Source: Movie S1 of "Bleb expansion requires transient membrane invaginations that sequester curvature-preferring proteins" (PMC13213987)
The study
The authors film cultured cells that form blebs, which are rounded outward bulges made where the plasma membrane detaches from the underlying actin cortex. They ask how the membrane and its proteins are reorganised while a bleb changes size.

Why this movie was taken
It is part of the basic description of the plasma membrane during blebbing. It shows a small region of a Ba/F3 cell (mouse pro-B line, grown in suspension), stimulated with the phorbol ester PMA to induce blebs and held under a thin agarose layer. The related figure used Ba/F3 cells stably expressing FLAG-tagged phospholipase D1, made for another study; the movie caption does not say whether these are the same cells. Magenta is CellMask, a plasma membrane stain; nothing else is labelled. Single panel, live fluorescence imaging, 28 frames, with a printed clock from 0 to 81 sec (about 3 s per frame). Scale bar 2 µm by the movie caption; the related figure panel gives 5 µm, so the scale is uncertain.

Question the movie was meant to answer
Where is plasma membrane signal found as a bleb forms and changes, and does its distribution change over time?

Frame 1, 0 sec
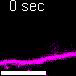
This is the edge of a Ba/F3 pro-B cell, where the plasma membrane is normally held against a thin, myosin-contracted actin cortex by linker proteins such as ezrin, radixin and moesin. Cortical tension keeps the cytoplasm under pressure, so where the cortex breaks or its linkers let go, membrane can balloon out in seconds as a bleb. In other cells, an actin cortex then reassembles under the bare membrane and myosin pulls the bleb back. PMA, which activates protein kinase C, is used here to promote this cycle. The expanding surface needs membrane from folds, from lipid flowing through the bleb neck or from vesicles, and retraction must store or remove the excess. CellMask can show where membrane gathers, but not the cortex or its linkers.

At 0 sec the cell has no resolved bleb in this stretch: the stained membrane runs as one continuous, gently curved band, consistent with a still-attached surface. A small stained spot just beneath it, on the probable cytoplasmic side, could be a fold or an endocytic vesicle. Faint haze on the opposite side may come from a thin protrusion or out-of-focus membrane; it is too weak to call a bleb beginning.

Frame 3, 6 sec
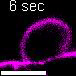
The cell has inflated a bleb: within the first 3 s a membrane dome rises to about nine-tenths of its height, and over the next 3 s it swells only a little more. Its neck also widens by about a tenth, on one side, as strong staining along the old cell edge retreats from beneath the overhanging wall. Such a fast start, then slowing, fits cytoplasm pushing through a local failure of cortex or linkers until pressure and membrane tension come near balance, with membrane probably still peeling off at that margin.

The bleb rim stains more weakly than the flanking cell surface, so its membrane is probably a smooth sheet, whereas the body surface holds folds and microvilli that pack more membrane into each spot. Unfolding could supply much of the new area, since a lipid bilayer stretches only about 4% before it ruptures [PMC3989058].

CellMask also persists across the bleb base, along the former cell edge, but thinner and patchier than before. Some membrane may have stayed with the old cortex as folds, tubules or vesicles, though neck membrane above or below the focal plane could look similar. A stained inward projection beside the neck may be another such fold.

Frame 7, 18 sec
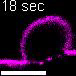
The bleb has nearly stopped inflating. Its dome rises only slightly after 6 sec and shows no retraction, so pressure and membrane tension are probably close to balance. The neck still widens, mainly on one side, where the bleb wall's foot shifts outward and the undercut wall becomes more upright. Membrane there is probably still peeling from the cortex, or the cortical gap is widening.

The membrane left across the base breaks up: by 12 sec its thin band has become separate CellMask spots, which stay almost in place along the former cell edge through 18 sec. Bleaching is unlikely, since the flanks remain strongly stained. The spots are probably short tubules of plasma membrane held at the old cortex: the same study's electron microscopy of Ba/F3 cells shows tubular invaginations continuous with the bleb base, and in its HT1080 cells similar base spots carry the membrane-bending protein FBP17. Neither is tested here, so vesicles remain possible. Stationary spots make a purely out-of-focus neck less likely, although widening could move some neck membrane out of focus. The inward projection beside the neck has also flattened into diffuse staining, perhaps as a fold opened or left focus.

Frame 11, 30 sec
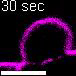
The bleb has stopped expanding and sits on a plateau: its neck hardly changes, and the dome's top drops only slightly by 30 sec. The cell surface beside one foot sinks about twice as far while the surface beyond the other stays level, so the bleb keeps its height and the drop is probably local settling or tilting of the cell rather than the start of retraction. In other blebbing cells, actin and myosin assemble under the membrane during such a pause, but CellMask cannot show that here. The rim over the dome sharpens without gaining total stain, so its membrane is probably not yet being packed; a wall standing more upright in the focal plane, or slightly better focus, would explain it.

The clearest change is beside the neck, where diffuse staining beneath the cell surface gathers from 21 sec into a strong inward projection by 30 sec. Membrane is probably folding or invaginating there, possibly storing excess area. Across the base, two remnant spots merge into a short streak while the thin link to the neck fades, so the remnant is rearranging along the old cell edge rather than simply draining away.

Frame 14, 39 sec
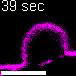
The bleb has begun to retract. Its dome drops farther than the cell surface on either side, so settling of the cell cannot explain it all, and its walls draw inward, more at the sides of the dome than at the neck. This shrinkage is gradual, far slower than the inflation. That fits a newly assembled actomyosin cortex contracting under the membrane, as in other blebs, though falling pressure could contribute and CellMask shows neither.

As the bleb shrinks, its rim becomes thicker and hazier inside, especially along one shoulder. Excess membrane is probably crumpling into folds or small inward tubules, although a wall tilting through the focal plane would also look broader.

The projection beside the neck spreads into a low thickening from 33 sec, so it was a transient fold or focus change rather than a lasting store. The remnant streak persists across the base, sinking slightly with the cell surface, so it remains associated with the old cell edge and has not yet visibly rejoined the bleb membrane.

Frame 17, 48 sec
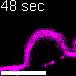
The bleb keeps retracting at a steady pace: its dome drops well beyond the slight sinking of the flanking surface. One wall moves inward down to its foot, so the neck now narrows from that side while the opposite foot stays anchored. This could reflect uneven contraction or reattachment to the cortex there, though neither is labelled.

As its outline shortens, the CellMask rim becomes thicker and stronger around most of the dome, approaching the flanks in strength. Membrane is therefore probably not leaving as fast as the surface shrinks, and packs into folds or tubules too fine to resolve; a tilting wall could add to the breadth.

The base remnant separates back into spots and shifts slightly with the moving wall, but still has not joined the rim.

Beyond the anchored foot, stained membrane rises from 45 sec above a persisting surface band. It may be a neighbouring bleb lifting off, but it is cut off by the field edge, and a fold could look similar.

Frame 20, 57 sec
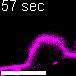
The bleb keeps retracting, a little more slowly than over the previous 9 s, with dome and one wall pulling in while the flanking cell surface stays nearly level. The moving wall now leans inward and its foot creeps toward the still-anchored opposite foot, lengthening the flat surface behind it. Bleb membrane is probably being laid back onto the cell cortex from that side, although a contracting cortex inside the bleb could also drag the foot.

CellMask stays dense in a broad rim, now about as strong as the flanks over the dome. This supports membrane compaction into unresolved folds or tubules during shrinkage.

The base remnant dwindles to one compact spot, which drifts slightly toward the anchored foot; its fainter neighbour fades, and by 51 sec the spot nearest that foot is replaced by a small spur on it. Some remnant may thus be rejoining the surface, or leaving focus.

The possible neighbouring bleb weakens into haze close to the surface, so a transient fold or small protrusion now seems likelier.

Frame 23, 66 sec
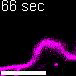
The bleb is still retracting, and it is losing its spherical cap and merging into the cell surface as a sloping mound. The dome drops more slowly again, while the moving wall swings inward and its foot now curves smoothly into the flat surface behind it. The opposite shoulder also relaxes into a shallow ramp, so the sharp angle at the once-anchored foot opens. This fits contraction around the whole bleb plus membrane being re-fastened at its margins, though neither actomyosin nor linkers are visible. The surface beyond that foot sinks too, by roughly 60% of the dome's drop, so some of the descent there may be local cell settling.

The rim stays broad and strongly stained but has stopped gaining stain, although the outline keeps shortening. Compacted membrane is therefore still held in the bleb, while some is now probably leaving it about as fast as the surface shrinks; near-saturated staining could hide a small further rise. A model of other blebs likewise needs the membrane to shrink along with the contracting cortex [PMC4632591].

The single remnant spot persists below the bleb base and sinks with the nearby surface without meeting the rim. It is therefore probably held by old cortex or cytoplasm, as a vesicle or the end of a tubule, rather than being pulled back by the bleb wall.

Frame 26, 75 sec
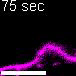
The bleb keeps retracting at about the same pace, shrinking into a low, sloping mound. Its dome drops more than twice as far as the surface beyond the once-anchored foot, while the moving wall leans further inward and blends into the nearly level surface behind it. Contraction and re-fastening of membrane at that margin remain the likeliest causes, though neither cortex nor linkers are labelled. CellMask stays dense and broad over the dome but begins to weaken slightly even as the outline shortens, so compacted membrane remains while some is probably passing back to the cell surface or interior.

New membrane staining gathers just inside the moving wall's foot, from faint haze at 66 sec to a distinct patch by 75 sec. Excess membrane is probably buckling inward or forming tubules where the wall is laid down, although the sloping wall crossing the focal plane could also contribute.

The remnant spot stretches from 72 sec into a faint streak by 75 sec without meeting the rim. It may be a vesicle or tubule changing shape, or tilting and leaving focus; dimming alone does not show that it has rejoined the surface.

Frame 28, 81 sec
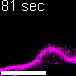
The bleb is still retracting when the movie ends, as a low mound that has not yet flattened. Its dome drops about twice as far as the surface beyond the once-anchored foot, and the moving wall continues as a smooth slope into the nearly level flank. Most of the inflation took about 6 s, but more than 40 s of retraction has not finished, which fits pressure-driven filling followed by slower actomyosin contraction, though neither is labelled. In other cells, expansion takes about 10 to 30 s and retraction 1 to 2 min [PMC4632591].

The CellMask rim over the dome now thins and weakens, to nearly a fifth below its level at 66 sec, though it is still stronger than at full expansion. The flank does not fade, so bleaching is unlikely. Compacted membrane is therefore probably being returned to the cell surface or taken inside, although some remains; a change in focus or wall slope could contribute.

The patch inside the moving wall's foot disperses into haze by 78 sec, so it was a brief fold or focus change. The base remnant thins to a faint line without visibly joining the rim; compression clips its lower edge, so its fate is unresolved. Faint staining reappears above the far shoulder, too weak to call a new bleb.

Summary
Blebbing pits cytoplasmic pressure against the membrane's attachment to the actin cortex. Where attachment fails, membrane balloons out; in other cells, a new actomyosin cortex then pulls it back. Here the Ba/F3 cell starts with a continuous stained edge at 0 sec. A bleb nearly reaches full height within 3 s, then slows by 6 sec, while its neck widens until about 18 sec. Its rim stains more weakly than the flanks, probably because folds have opened into smooth membrane. CellMask also remains along the former cell edge, breaking into spots by 12 sec.

After a plateau to about 30 sec, the bleb retracts, clearly by 39 sec, fastest up to about 48 sec and then more slowly. One foot moves inward from about 48 sec while the other stays nearly fixed, and the rim becomes denser and broader until about 57 to 66 sec, then weakens partly. By 66 sec the bleb is a sloping mound, still not flat at 81 sec. Slow contraction and membrane reattachment would explain this, but the movie labels neither actin nor linkers.

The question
Plasma membrane signal follows the whole bleb outline, and its distribution changes. The expanded rim is weaker than the flanks (6 and 18 sec). During retraction the stain summed across the rim rises by about 60% from its plateau level to 57 to 66 sec, then falls by nearly a fifth by 81 sec, still above the plateau. Signal also remains across the base as a thin band, then as spots, dwindling to one by 57 sec.

The movie answers this partly. It clearly shows where signal lies and that it redistributes in this bleb. It does not show whether dense staining means folds, tubules or a tilted wall, or where the base signal ends up. It is one bleb in one plane, and near-saturated staining makes the intensity ratios approximate.

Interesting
1. Membrane remains at the old cell edge after the bleb lifts away. Tubules are likeliest: electron microscopy in the same study shows tubular invaginations continuous with the Ba/F3 bleb base, and in its HT1080 cells similar CellMask spots coincide with the membrane-bending protein FBP17. I am fairly sure it is real membrane, since spots persist for tens of seconds, but less sure that these spots are those tubules. Correlative electron microscopy of a filmed bleb, with FBP17 and actin markers, could test this; an external quencher would show whether they stay open to the outside.

2. Retraction is lopsided: one foot creeps inward while the other stays nearly fixed. Linkers may reattach membrane from one side, or contraction may be uneven. The asymmetry is clear in this plane, its cause a guess. Imaging ezrin and myosin together, then inhibiting each, would help.

3. Rim staining rises, then falls, while the outline shortens to roughly half. Membrane may first be compacted faster than it leaves, then be cleared into the cell surface or interior. I am moderately sure of the sequence; tilt, focus or dye uptake could contribute, but the flank did not fade, so bleaching is unlikely. Unsaturated volumetric imaging with a lipid-anchored fluorescent protein, plus a membrane tension probe, would test it.

